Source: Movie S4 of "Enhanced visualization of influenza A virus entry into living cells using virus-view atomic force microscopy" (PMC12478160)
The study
The authors built a low-force atomic force microscope (AFM) with a soft, ultra-narrow cantilever, combined it with a confocal microscope, and used it to film influenza A virus particles and the plasma membrane of living MDCK (dog kidney) cells during the early steps of virus entry.

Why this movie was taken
It is used to follow one virion on the cell surface over a long period. Living MDCK cells, with no drug or enzyme treatment mentioned, were inoculated with Alexa Fluor 594-labelled influenza A/WSN (H1N1) at about 200 particles per cell and imaged at 37 °C near the cell periphery. Only the AFM height image is shown, as a single grey panel: brighter is higher, darker is lower, over a 400 nm height range; there is no fluorescence channel. The yellow arrowhead marks the tracked virion. The field is 6.0 × 4.5 µm; scale bar 1000 nm. Frames are 5 s apart, and the printed clock runs from 225 s to 575 s, part of a 1,500 s recording.

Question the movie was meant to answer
How does the position of a single virion on the cell surface behave over time, if it changes at all?

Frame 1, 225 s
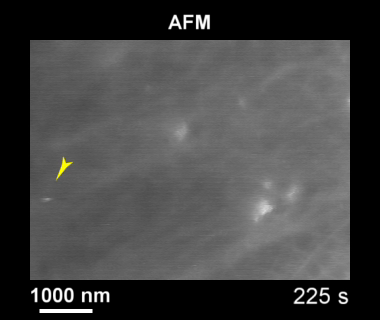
The system is the thin edge of a living MDCK cell, whose plasma membrane lies over cortical actin and carries sialic acid-bearing glycoproteins and glycolipids. Influenza A virions are roughly 100 nm across. From other work, their haemagglutinin binds sialic acid through many weak, short-lived contacts, while neuraminidase cuts the sugars away. A particle can therefore be held without being fixed, stepping as bonds break and re-form or riding on diffusing receptors, until it is captured for endocytosis, often in a clathrin-coated pit, or detaches. The experiment asks how one virion's position evolves before any such outcome.

At 225 s the marked virion sits on a low, fairly smooth stretch of membrane, away from the taller protrusions. It registers as a short streak about 200 nm long but only a few scan lines deep, which may mean that it shifted while the tip passed over it, so it is probably loosely bound; one frame cannot prove this. The cell itself raises broader, taller bumps, singly and in a cluster, probably small actin-based protrusions or ruffles, though height alone cannot exclude other virions. Faint oblique ridges probably reflect actin bundles beneath the membrane. No pit or membrane rise is evident around the virion.

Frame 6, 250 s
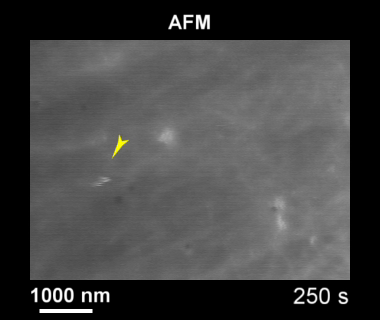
The virion is travelling across the membrane in fits and starts, ending about 1.1 µm from its 225 s position. It advances roughly 0.4 µm, slips back slightly, jumps about 0.7 µm between 235 and 240 s, then nearly stops and creeps on. Whole-cell drift cannot explain this, because the nearby bump and the distant cluster shift less and in different directions.

Haemagglutinin bonds breaking and re-forming, helped by neuraminidase, would give such jumps and pauses; the frames do not separate this from diffusion on mobile receptors. The path roughly parallels the oblique ridges, so cortical actin may guide it, though pushing by the tip remains possible. At 250 s the virion registers as several offset streaks, as if it shifted between scan lines, strengthening the case for loose binding.

The cell is active too: the nearby bump flattens by 235 s to leave a faint pit, then a swelling rises at the pit's edge and covers it by 245 s. In COS-7 cells, actin-driven swellings cap clathrin-coated pits in this way (PMC5953504), so this may be an endocytic site closing; height alone identifies neither protein. Other small pits persist a few hundred nanometres from the virion from 240 s, but none has captured it.

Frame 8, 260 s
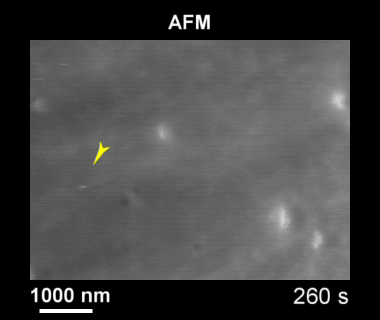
The virion slips backward and then re-anchors: it retraces about 0.45 µm by 255 s, undoing much of its earlier jump, then shifts only about 0.1 µm by 260 s. That last displacement is comparable to the nearby bump's own movement, so it need not be active travel. A large reversal followed by near-arrest fits haemagglutinin contacts breaking and re-forming, or diffusion on mobile receptors, and weakens a steady one-way push by the tip. The virion now registers on only two or three lines, which may mean poor holding under the tip; this is not evidence of uptake. Similar brief streaks elsewhere at 260 s make its identification less secure.

The two neighbouring pits persist, but the virion is now about 0.8 µm from the larger one, nearly double the earlier gap, so they are not capturing it.

Meanwhile the cell raises a new bump at the far side by 255 s. In the cluster, two swellings flank an open pit at 250 s and merge into one taller mass that covers it by 255 s, again like an endocytic site closing, probably through local actin assembly. The virion's own patch stays flat.

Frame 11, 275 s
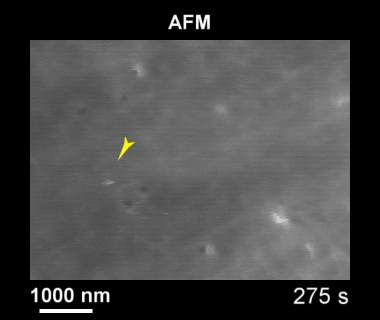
The virion turns again and resumes its earlier heading, covering about 0.5 µm toward the two neighbouring pits and recovering the ground it had just lost. It first moves less than 0.1 µm by 265 s, then about 0.2 µm in each of the next two intervals, while the pits shift only about 0.1 µm. Membrane drift therefore explains little of its travel. A second reversal within 25 s fits a back-and-forth walk on re-forming haemagglutinin contacts or mobile receptors better than a steady one-way push by the tip. Its trace is clearer again, and its gap to the larger pit narrows from 0.8 to about 0.55 µm, still without capture.

Elsewhere, the nearby bump subsides by 270 s while others rise. One swelling grows beside a pre-existing pit; another covers the site of a small pit between 270 and 275 s. This again resembles the capping of clathrin-coated pits by actin-driven swellings, so many of the cell's bumps may be closing endocytic sites rather than ordinary protrusions or ruffles, though height alone cannot identify clathrin or actin.

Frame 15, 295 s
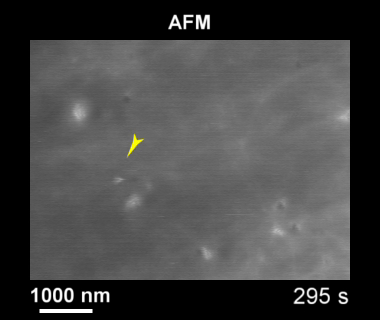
The cell appears to close three endocytic sites without capturing the virion. At the smaller neighbouring pit, a swelling rises beside it by 280 s, peaks around 285 s and has nearly flattened by 295 s, leaving no clear pit. The larger neighbour follows, with membrane rising along one side by 285 s and covering it by 295 s. A third pit, farther away, acquires a raised rim by 290 s and a tall mound five seconds later. This supports reading many of the bumps as pit-closing swellings, probably driven by actin, although clathrin and vesicle scission remain unseen.

The virion stays about 0.5 µm from the larger site, so proximity alone did not bring capture. It barely moves until 285 s, steps about 0.3 µm by 290 s, then returns roughly half that distance; a stable small pit shifts less than 0.1 µm during that step. Such short, reversible motion fits continued loose attachment, through re-forming haemagglutinin contacts or mobile receptors.

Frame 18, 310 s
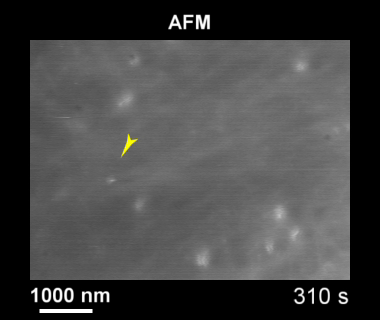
The virion has entered a quiet phase. It covers only about 0.15 µm in 15 s, in steps under 0.1 µm, whereas earlier it jumped several hundred nanometres. The swelling over the former larger pit shifts by a similar amount in another direction, so membrane movement could account for much of this creep. Several haemagglutinin contacts holding at once would explain the arrest, as would local confinement of its receptors. The virion still stands clear as a compact streak on flat membrane, with no pit or swelling forming around it.

The cell, meanwhile, covers four other pits. One about 1.5 µm from the virion gains a raised edge by 300 s and a full mound by 305 s, and one at the far side and two in the cluster follow almost the same course. The tall mound that formed by 295 s broadens, then sinks nearly flat by 310 s. This rise and fall over some 15 s fits transient actin assembly at closing endocytic sites, while new pits appear elsewhere.

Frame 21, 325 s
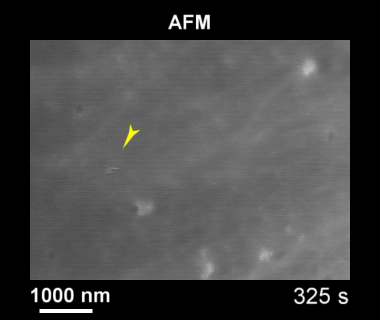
The virion stays nearly arrested until 320 s, then slips loose. It shifts less than 0.1 µm by 315 s and hardly at all by 320 s, then steps about 0.2 µm away from the neighbouring swelling by 325 s. A pit about 1.2 µm away moves only some 0.06 µm in that last interval, so local membrane drift is not enough to explain the step. The compact virion also breaks into faint offset streaks, as at 250 s, so its hold has probably weakened through lost haemagglutinin contacts; tip pushing remains possible. No pit or swelling forms at its site, so uptake is not indicated.

The cell completes another probable endocytic closure: a pit with a raised edge at 310 s is covered by a mound at 315 s, which is almost flat by 325 s, leaving no pit. Other swellings last longer. The one nearest the virion broadens anew and becomes notched, and the far-side mound grows taller, so the earlier 15 s cycle is not universal. Prolonged or repeated actin assembly could explain this.

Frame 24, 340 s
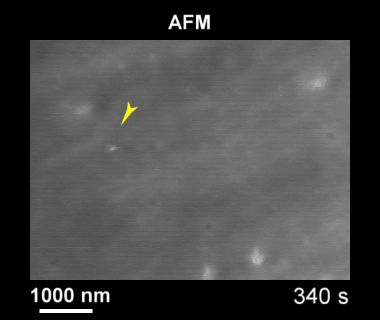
The virion is mobile again but still held: it steps about 0.25 µm by 330 s, slips back roughly half as far by 335 s, then moves nearly 0.3 µm by 340 s. Two reference pits shift less than 0.05 µm, so it is travelling over the membrane. Changing numbers of haemagglutinin contacts, or diffusion of the receptors it holds, could explain these reversible steps, although the tip may contribute. Its trace is compact at 330 and 340 s and breaks into offset streaks at 335 s, yet the larger steps bring it to the compact positions, so trace shape is not a direct measure of its grip.

The virion's path brings it from about 1.3 to 0.9 µm from a pit that is itself closing: one edge rises by 330 s, a mound covers it by 335 s, and that mound is sinking by 340 s. The virion lies too far away to be its cargo. The older notched swelling near the virion spreads into lobes, then flattens between 335 and 340 s, probably as its actin support disassembles. A small new pit appears near the cluster by 335 s and persists.

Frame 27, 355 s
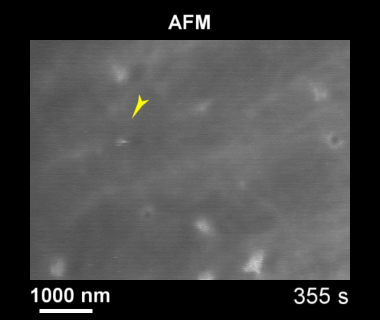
The virion keeps jiggling within a small patch, still bound but not captured. It steps about 0.3 µm by 345 s, returns about 0.2 µm by 350 s, then moves just over 0.1 µm, ending only about 0.2 µm from where it began. Most reference pits shift less than 0.05 µm per interval, but one about 1.4 µm from the virion moves nearly 0.2 µm in a similar direction during the return step, so local membrane or cortical movement may contribute there. Exchange of haemagglutinin contacts, or receptors diffusing within a confined patch, would fit this back-and-forth motion, though the tip may be shifting the particle. Its trace stays clear throughout, and the membrane beneath stays flat.

The cell continues closing pits elsewhere. The mound that was sinking about 0.9 µm from the virion is gone by 345 s. The recent pit near the cluster gains a raised edge by 345 s and is covered by 350 s, while a faint pit at the near corner shows raised edges at 350 s and is covered by 355 s. Two persistent pits acquire raised rims at 355 s, probably from actin assembly starting closure.

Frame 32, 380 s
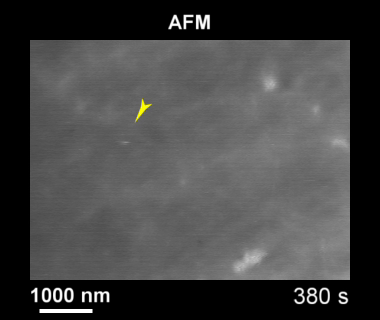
The virion returns to a quiet phase like that at 300-320 s. Every step stays at or below about 0.1 µm, leaving it less than 0.1 µm from its 355 s position. Nearby swellings shift at least as much, so membrane movement may explain the residual jiggle. Several haemagglutinin contacts holding together, or confined receptors, could cause this second arrest. Its trace thins to a line or two by 380 s, but without a pit or swelling this probably reflects changing tip contact rather than uptake.

The raised rims at 355 s did precede closure: mounds cover both pits by 360 s. The one about 1.4 µm from the virion shrinks from 365 s and is gone by 380 s, leaving no pit, while the far-side mound subsides to a low ridge. Several older swellings also flatten, and a new one appears by 370 s and grows. The clustered mass persists and changes shape, probably through continuing actin turnover. Pit closure thus proceeds independently of the stationary virion.

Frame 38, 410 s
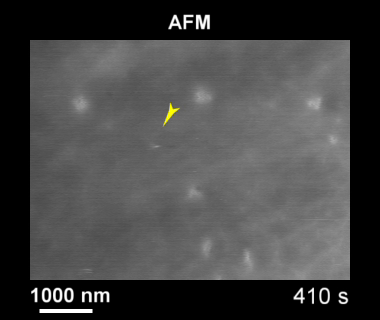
The virion leaves its second arrest and creeps mostly one way, ending about 0.6 µm from its 380 s position. It wavers by 0.1-0.15 µm per frame until 395 s, then takes steps of roughly 0.15, 0.1 and 0.2 µm. A persistent pit shifts only about 0.1 µm overall before its closure, so the virion really moves over the membrane. Piecemeal replacement of haemagglutinin contacts, with neuraminidase clearing sialic acid, could produce this creep. But much of it runs along the scan lines, so tip pushing is harder to exclude here. At 400 s the virion looks fainter, then returns as offset streaks, arguing against uptake.

The cell meanwhile closes four pits, all about 1 µm or more from the virion. One is covered by 395 s and another by 405 s; two show raised edges at 405 s and mounds at 410 s. The clustered mass splits and shrinks. A separate swelling nearly flattens at 405 s, then one rises nearby by 410 s, suggesting renewed actin assembly.

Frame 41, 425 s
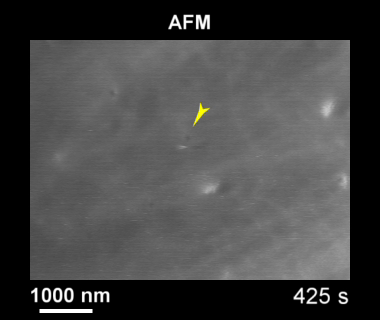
The virion steps about 0.15 µm by 415 s, jumps 0.35 µm by 420 s, then almost stops. A pit about 1.7 µm away shifts less than 0.05 µm throughout, so whole-cell drift is not the cause. However, two nearer or taller swellings also shift 0.25-0.3 µm in the same general direction, so local cortical flow could contribute. Loss and renewal of haemagglutinin contacts fits the jump and arrest, but the movement lies along the scan lines, so tip pushing remains plausible.

At 425 s a faint new pit appears about 0.2 µm from the virion, closer than the earlier pits followed here. A single frame cannot show whether it persists or is endocytic, and the virion still stands outside it.

The cell flattens four swellings, including two elongated ones by 420 s, probably as their actin disassembles. The swelling about 0.9 µm from the virion instead grows, and another rises at the far side; the dark hollow beside the nearer one is where the tip undershoots after tall features, so it need not be a pit. The distant pit gains a slightly raised edge, possibly starting closure.

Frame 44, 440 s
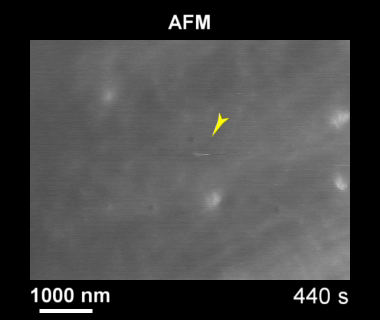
The virion slips past the neighbouring pit instead of entering it. It moves about 0.35 µm by 430 s while the pit, only 0.2 µm away at the start, shifts less than 0.05 µm, so neither local membrane drift nor cortical flow explains this step. It then slows, moving about 0.15 µm and then under 0.1 µm, and ends about 0.35 µm from the pit. Loss and renewal of haemagglutinin contacts would fit, but the main step again runs along the scan lines, so tip pushing remains possible. The pit persists for 15 s without a raised edge; if it is endocytic, proximity again did not bring capture.

The distant pit's raised edge at 425 s did precede closure: a mound covers it by 430 s and is sinking by 440 s. The swelling nearest the virion becomes notched, then compacts, probably through actin turnover. The cell also deepens one faint pit and shows another new one at 440 s.

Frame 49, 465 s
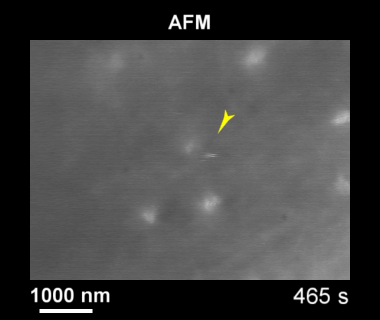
The cell appears to close the pit beside the virion and leave the virion outside. The pit, present since 425 s, gains a raised edge by 450 s; membrane rises around a remaining notch by 455 s, covers it by 460 s and is sinking by 465 s. This supports reading it as endocytic, probably closed by actin, though clathrin and scission remain unseen. The virion stays about 0.3-0.4 µm away, so it is not that pit's cargo.

The virion itself steps about 0.2 µm, pauses, then moves about 0.35 µm by 455 s and drifts back in smaller steps. The largest step runs mostly across the scan lines, making simple line-wise tip pushing less likely, and a nearby reference pit barely shifts. Haemagglutinin contacts probably broke and re-formed; the rising membrane may also have displaced it.

Elsewhere, the cell covers a far-side pit by 460 s and another about 1.5 µm from the virion by 465 s. A separate swelling peaks at 455 s and is nearly gone five seconds later.

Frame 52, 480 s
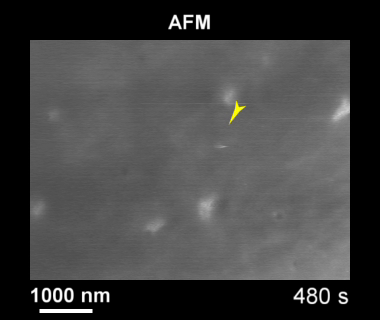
The cell finishes the closure next to the virion, and the virion is still there on the surface. The swelling over that site keeps sinking and is gone by 480 s with no pit left, while the virion stays on flat membrane, confirming that it was not the cargo.

The virion itself steps about 0.25 µm by 470 s, mostly across the scan lines, while the neighbouring swelling shifts slightly the opposite way, so neither shared membrane flow nor simple line-wise tip pushing explains it well. It then slows to about 0.15 µm and less, as if lost haemagglutinin contacts were replaced. Its trace goes from offset streaks to a compact form at 475 s, then thins, but without a dip or swelling beneath it these changes say little about its attachment.

About 1 µm away, a faint pit gains a raised edge by 470 s and is mounded over by 475 s, probably through local actin assembly. A more distant pit acquires a raised edge at 480 s, perhaps beginning closure. Two older far-side swellings fade as new ones rise elsewhere.

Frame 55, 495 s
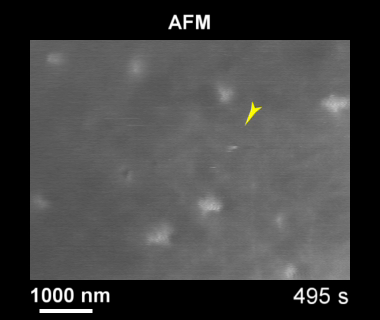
The virion creeps about 0.2 µm over the membrane and then almost stops, still bound and not taken up. It steps about 0.1 µm by 485 s and about 0.15 µm by 490 s, then moves less than 0.05 µm. The neighbouring swelling barely shifts during the two steps, so shared membrane flow explains little; loss and renewal of haemagglutinin contacts would fit, but the net movement lies along the scan lines and tip pushing remains possible. Its trace fades at 485 s and recovers while it is nearly still, so the fading is not a sign of uptake; the membrane beneath stays flat.

The cell meanwhile covers three pits, all at least 1.5 µm away. The raised edge seen at 480 s did precede closure: it grows by 485 s, becomes a mound by 490 s and is sinking by 495 s. A far-side pit is covered by 490 s and one near the corner by 495 s. Another, about 2 µm from the virion, gains raised edges, perhaps as local actin assembly begins its closure. An older swelling flattens by 490 s.

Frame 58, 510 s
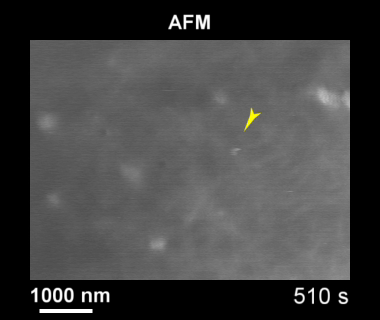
The virion makes one modest step and then falls quiet, still bound and outside any pit. It moves about 0.15 µm by 500 s, while the swelling about 1 µm away hardly shifts, so membrane flow explains little. It then shifts only about 0.05 µm and slips back less than 0.1 µm. This fits haemagglutinin contacts being lost and replaced, or briefly confined receptors; tip pushing cannot be excluded. Its trace is compact at 500 s, just after the step, and streaked while it is quiet, so streaking alone does not show a looser hold.

The pit with raised edges at 495 s did proceed to probable closure: a mound covers it by 500 s, broadens by 505 s and is sinking at 510 s. The cell also flattens several older swellings, including one about 1.1 µm from the virion that elongates, thins and is nearly gone by 510 s, probably as its actin support disassembles. A new swelling rises at the far edge by 505 s, while a small faint pit persists about 1.4 µm from the virion.

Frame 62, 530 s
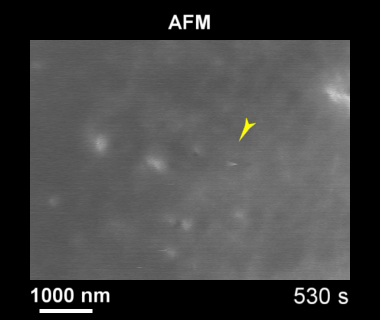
The virion stays in its quiet phase for another 15 s, then slips loose again. It shifts less than 0.1 µm by 515 s and barely moves until 525 s, then steps nearly 0.2 µm by 530 s. That step runs mostly across the scan lines, and a small pit and several swellings shift only about half as far or less, so neither membrane drift nor simple line-wise tip pushing explains it well. Lost haemagglutinin contacts or released receptor confinement would fit. No pit or swelling forms beneath the virion.

The faint pit about 1.4 µm away does proceed to probable closure: it gains a raised edge by 520 s, and a mound covers it by 525 s and elongates by 530 s. A farther pit is rimmed at 515 s and mounded by 520 s, but its swelling persists, suggesting prolonged actin assembly. Another pit, about 1.5 µm from the virion, has raised edges by 530 s, and a small notched rise appears about 0.7 µm away, possibly a new closing site. Several older swellings flatten.

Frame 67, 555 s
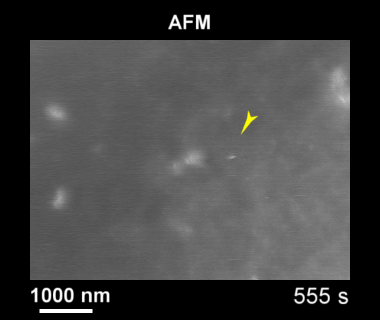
The cell appears to close two more endocytic sites beside the virion without taking it in. The notched rise seen at 530 s was not yet a closure: it subsides to a pit by 535 s, and a fainter pit lies just beyond it. Both persist until 545 s, gain raised edges at 550 s and are mounded over by 555 s, probably through local actin assembly.

The virion steps toward the nearer pit, coming within about 0.4 µm at 540 s, then jumps back about 0.2 µm while the pit hardly moves, so membrane drift is not the cause. Changing haemagglutinin contacts fit, but these steps follow the scan lines and tip pushing remains possible. Two smaller steps, partly across them, leave it under 0.2 µm from its 530 s position, compact and outside the mound, whose rise may have nudged it.

The pit 1.5 µm away closes more slowly: rimmed until 540 s, mounded at 545 s, sinking by 555 s.

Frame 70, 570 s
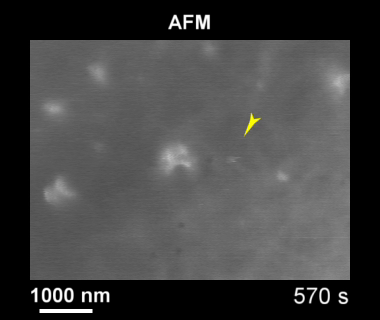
The virion holds nearly still, still bound and not internalised. It shifts less than 0.05 µm by 560 s and again by 565 s, then about 0.1 µm by 570 s, no more than nearby membrane features move. Several haemagglutinin contacts holding together, or confined receptors, would explain this. Its trace grows fainter, to offset streaks by 570 s; no pit or swelling forms beneath it, so uptake is not indicated, but its attachment cannot be read from this.

The cell is more active around it. The two mounds beside the virion fuse by 560 s, then broaden into a lobed, deeply notched mass that outlasts the usual cycle of about 15 s. Swellings over closed clathrin pits can grow into ruffle-like, actin-driven protrusions in COS-7 cells (PMC5953504), which may be happening here. The virion does not move with it.

The sinking mound about 1.5 µm away is gone by 560 s, but a pit reappears there by 565 s and deepens, with another beyond it. Coated pits can reopen at almost the same spot 10-70 s after closing, although rarely after capping by a swelling (PMC5953504), so this is either a reopening or a new pit at a reused site. A new small swelling grows about 1 µm from the virion, and two rise at the far side.

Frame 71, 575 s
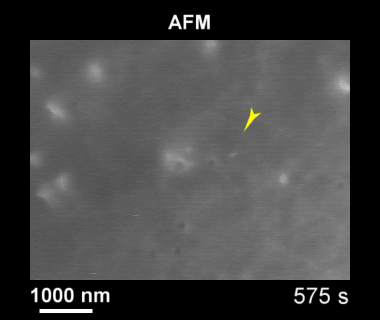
The virion ends this sequence still on the open membrane and quiet. It shifts less than 0.1 µm, across the scan lines, while the swelling about 1 µm away moves less than 0.05 µm, so this is too small to count as a clear step. Its trace is more compact than at 570 s but the faintest of the sequence. No pit or swelling is evident beneath it, so uptake is not shown, but one frame cannot tell a change in tip contact from the start of sinking.

The lobed mass beside it sinks sharply and its notch shrinks to a pit-like depression, probably as supporting actin disassembles. A small pit-like spot lies between mass and virion, about 0.4 µm from the virion; scanning behind a tall mass can darken this side, so it is uncertain. The pit about 1.6 µm away gains a slight raised edge, perhaps starting closure, and the near-side mass splits in two.

Over 350 s, then, the virion's position is neither fixed nor steadily directed: jumps, reversals and creep alternate with arrests. Neighbouring pits repeatedly close without it, so proximity alone is not enough. Influenza virions can instead induce their own coated pits (PMC2777510), which the surface here does not show.

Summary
Influenza haemagglutinin holds sialic acid through many short-lived contacts, which neuraminidase helps to turn over (PMC5366856), so a virion can be bound yet mobile. Here the virion jumped up to about 0.7 µm between frames, slipped back by 255 s, resumed its heading by 275 s, then nearly arrested (295-320 s, about 0.06 µm per frame). It jiggled locally until 355 s, arrested again until 380 s, crept and stepped until about 495 s, and made mostly small or reversible movements before ending quiet at 575 s. Its trace varied between compact and offset streaks, but this did not clearly follow its movement, so it is a poor guide to grip. I saw no uptake or lasting detachment.

The MDCK cell meanwhile opened pits, raised their edges and covered them with swellings, many of which sank within about 15 s. This matches capping of clathrin-coated pits by actin-driven swellings in COS-7 cells (PMC5953504), although neither clathrin nor actin was imaged here. Pits within about 0.3-0.6 µm of the virion were covered by 295, 460 and 555 s without taking it in. The last pair's swellings fused and persisted as a lobed mass until 575 s.

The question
The virion's position changes greatly. It ends about 3.6 µm from its start after a path of roughly 10 µm. Net shifts were about 1.3 µm (225-310 s), 1.1 µm (310-410 s) and 1.5 µm (410-495 s), but only 0.1 µm (495-575 s). Despite reversals, the first three share a general heading, so the long-term path is biased.

The movie answers clearly that one bound virion moves, pauses and resumes. Nearby pits and swellings show no matching net drift, so neither whole-cell drift nor shared cortical flow carries it, though local flow may add to single steps. The cause is only partly answered: haemagglutinin exchange, receptor diffusion and tip pushing remain unseparated. In this study's Movie S3 (27 °C), virions moved about 1 µm in 290 s without AFM, so the tip is not required for motion. Identity rests on the arrowhead, with no fluorescence shown.

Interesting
1. Nearby pits close without the virion (295, 460, 555 s). Influenza virions can use existing pits but also induce their own (PMC2777510), so passing pits may matter little, or encounters may simply be rare. In Movie S5 the virion almost stopped once clathrin assembled at its site, so the arrests here might be unseen clathrin assembly that failed in the first two cases. I am confident of the exclusion, not its cause. Test: label clathrin and track many virions, comparing arrest and capture with clathrin arrival.

2. The net path is biased, mostly along the scan lines and, early on, the cell's oblique ridges. Cortical actin could guide it; so could the tip, or chance in one trajectory. Confidence is low. Test: rotate the scan axis, vary force, disrupt actin, and compare fluorescence tracking without AFM at 37 °C. Neuraminidase inhibition would test its contribution.

3. Closure dynamics vary: many swellings last about 15 s, whereas the fused mass persists, and a pit reappears at a closed site (565 s). Ruffle-like growth after closure and reopening after 10-70 s are both known, but reopening is unusual after capping (PMC5953504), so this could be site reuse or failed closure. I am moderately sure of the height changes, less of their meaning. Test: image clathrin, actin and dynamin with AFM, plus a scission assay.

